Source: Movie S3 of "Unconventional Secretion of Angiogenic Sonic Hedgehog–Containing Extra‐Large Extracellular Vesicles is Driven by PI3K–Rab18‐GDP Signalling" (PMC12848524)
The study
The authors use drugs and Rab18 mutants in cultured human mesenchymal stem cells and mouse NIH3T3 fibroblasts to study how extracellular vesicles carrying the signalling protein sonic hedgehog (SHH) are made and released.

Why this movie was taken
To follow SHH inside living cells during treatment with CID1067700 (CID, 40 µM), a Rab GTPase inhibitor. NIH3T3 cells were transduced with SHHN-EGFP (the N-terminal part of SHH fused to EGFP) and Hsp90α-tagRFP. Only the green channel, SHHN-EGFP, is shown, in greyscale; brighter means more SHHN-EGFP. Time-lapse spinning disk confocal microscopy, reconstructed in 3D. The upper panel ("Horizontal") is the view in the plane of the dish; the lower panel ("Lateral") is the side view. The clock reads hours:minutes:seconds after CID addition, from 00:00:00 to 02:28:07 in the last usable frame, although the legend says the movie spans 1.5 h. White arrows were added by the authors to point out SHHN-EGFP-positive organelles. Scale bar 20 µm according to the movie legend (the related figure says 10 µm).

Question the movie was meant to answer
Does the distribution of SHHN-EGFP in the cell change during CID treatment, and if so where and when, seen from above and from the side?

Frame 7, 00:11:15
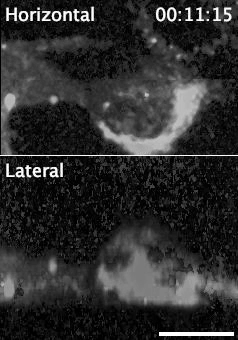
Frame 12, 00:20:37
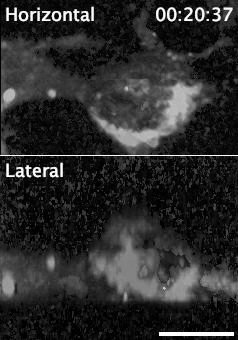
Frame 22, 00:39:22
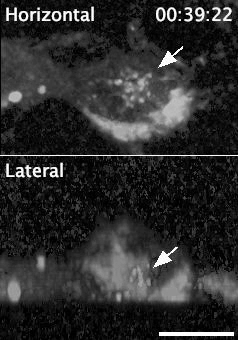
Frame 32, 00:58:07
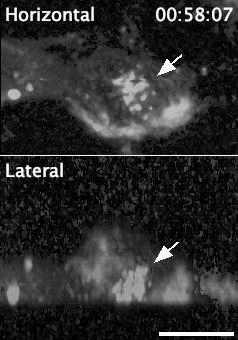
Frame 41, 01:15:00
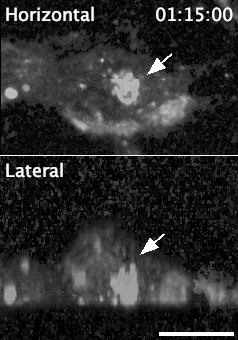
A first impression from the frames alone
The cluster passes through a Golgi-ribbon-like assembly sequence while the crescent fades. Frames show: about 20 min with little change inside the cell's dim region, then separate granules (24-34 min), short chains (45-50 min), lobed bodies (54-62 min) and a compact mass (about 79 min), while the crescent thins and becomes patchy. Established knowledge: scattered Golgi ministacks join and gather near the centrosome in a similar order, and synchronised ER cargo reaches the Golgi as a wave. Inference: the movie may show a cargo wave filling a Golgi or TGN that then compacts, with blocked exit, instead of stalled endosomes. A release from some earlier hold, such as handling or cooling before imaging, could also time the wave without the drug. Stalled late endosomes remain possible.

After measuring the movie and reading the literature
Hedgehog patch brightens mostly in place, one cell
In one drug-treated cell, a patch beside the nucleus fills with fluorescent Hedgehog over about an hour while a bright rim of the same protein fades; after 39 minutes the patch brightens far more than it shrinks, but the movie cannot show which compartment it is, where the protein came from, or whether the drug caused it.

The decisive tests are missing: no compartment marker, no vehicle movie, no unsaturated stack, and one cell. Its CID-treated neighbour, partly in view, shows no comparable cluster, and none of five other movies can test repetition.

In this cell sonic hedgehog starts as a bright crescent at one side, and a patch beside the nucleus becomes the dominant object. The reader's order of granules, chains, lobes and mass is visible. Spots peak at 21 at 45 min; pieces then merge into mostly one or two.

Two details change the picture. After 39 min the patch brightens about 2.4-fold by 79 min while its footprint goes from 67-76 to 65 µm2 and its radius of gyration from 11.7-12.5 to 10.8 px. Tripling frame 22 under the display limit, moving nothing, gives one piece with solidity 0.79 against a real 0.87. Much of the 'compaction' is thus brightening and clipping, with a small true contraction. And the crescent's near-ceiling area falls by 62% in 22 min, before most cluster growth.

Several results limit this. Before 39 min the footprint grows and new granules appear. A ring seen by eye at 13-19 min correlates poorly with the later pattern. The simulation is weaker from earlier frames and never gives the contraction. The crescent's onset moves to 45 min at another threshold, and a neighbour dims too in the first 11 min. Traffic from outside the measured circle was not tracked.

The literal idea of scattered Golgi pieces converging is therefore weakened. Cargo filling membranes already at the site by 39 min is somewhat favoured, about 55%. The authors' model, inward transport of Rab18-GDP endosomes, stays a serious rival at about 32%.

The compartment is unknown. AP-1 overlap and an unshown GM130-negative remark come from Rab18S22N cells; they disfavour cis-Golgi and leave the TGN open. In the nearest paper opened, synchronized ShhN reaches a TGN46-positive area in 15-30 min and has left as puncta by 60 min. Longer retention here could mean blocked exit; that is inference. A cold-timed wave has no support in the Methods but lacks a control.

The paper already reports the perinuclear accumulation, and Fig. 3A shows the fading crescent without plotting it. What is left as new is a single-cell measurement and a modest alternative explanation.

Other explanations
How the signal rises:
1. Authors' model: Rab18-GDP endosomes carried inward, probably by dynein, then vertical elongation. About 32%. For: AP-1 overlap; S22N raises perinuclear SHH (145/169 against 33/112 cells); new granules and footprint growth before 39 min fit arrival. Against: little contraction while most signal accrues after 39 min. Incoming movement was not measured, so this rival is not excluded.
2. Literal Golgi-ribbon assembly from scattered ministacks, as in the title. About 8%. For: similar order and a small late contraction. Against: radius first increases; much of the solidification is brightness; GM130 remark; by 112 min the mass is about 70 px tall and 22 px wide (19 by 6 µm, with axial blur).
3. Rendering, focus or unmasking for the whole sequence. About 5%. For: clipping, drift, row discontinuity, lateral occlusion. Against: smooth rise in the Horizontal view while the neighbour is steady. Part of the solid look is certainly display.

What starts it (separate question, no control):
4. Cooling or handling rather than CID, about 12%. For: 20 °C holds ShhN at the TGN and warming releases it. Against: Methods give 37 °C for long-term imaging and no cold step.
5. Stress, or a change peculiar to this cell: it reshapes during the movie and its CID-treated neighbour shows no cluster. Cannot be excluded.

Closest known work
Nearest besides the source: PMC8931250 (opened). RUSH EGFP-ShhN in HeLa becomes juxtanuclear and TGN46-positive at 15 min, is Golgi-located in about 80% of cells at 30 min, and has left as puncta by 60 min; 20 °C holds it in the TGN. Same: ShhN filling a juxtanuclear compartment in tens of minutes. Differs: artificial ER hold, no CID, cholesterol-free construct, no retention past 1 h.
- PMC12848524 (source, opened): same cell and accumulation, read as endosome gathering.
- PMC12858347 (opened, passages): GRIA1 and clathrin in ShhN export from the TGN; knockdown slows exit. No CID or Rab18 in passages read.
- PMC13408501 (opened, passages): controlled post-Golgi block; Golgi-associated recycling endosomes expand with GPI-anchored cargo. Different cargo and drug.
- PMC4527730 (opened, passages): CID1067700 inhibits Rho, Ras and Rab GTPases and EGFR degradation; no Golgi cargo result in passages read.
- PMC11811055 and PMC6178983: abstract openings only.
Left as new: only the measurement, in one cell, that after 39 min the cluster brightens much more than it contracts, and the crescent time course.

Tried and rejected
- Convergence test by footprint and radius: both grow before 39 min, then shrink slightly by 79 min. It argues against long-range convergence of visible granules, not against arrival of unseen carriers.
- Gain-and-clip simulation: explains much of the solidification from frame 22, less from frames 16-18, and not the contraction.
- Frame correlation as proof of fixed granules or a pre-existing ring: not supported; values are low to middling and several best shifts sit at the search limit.
- First cluster-excess measure rejected: its background rule changed at frame 25; redone in a check.
- Signal conservation between crescent and cluster: invalid with clipped display values.
- Scale-bar conflict: none.
- Searches for CID1067700 with Golgi exit found no direct precedent; titles and abstracts only.

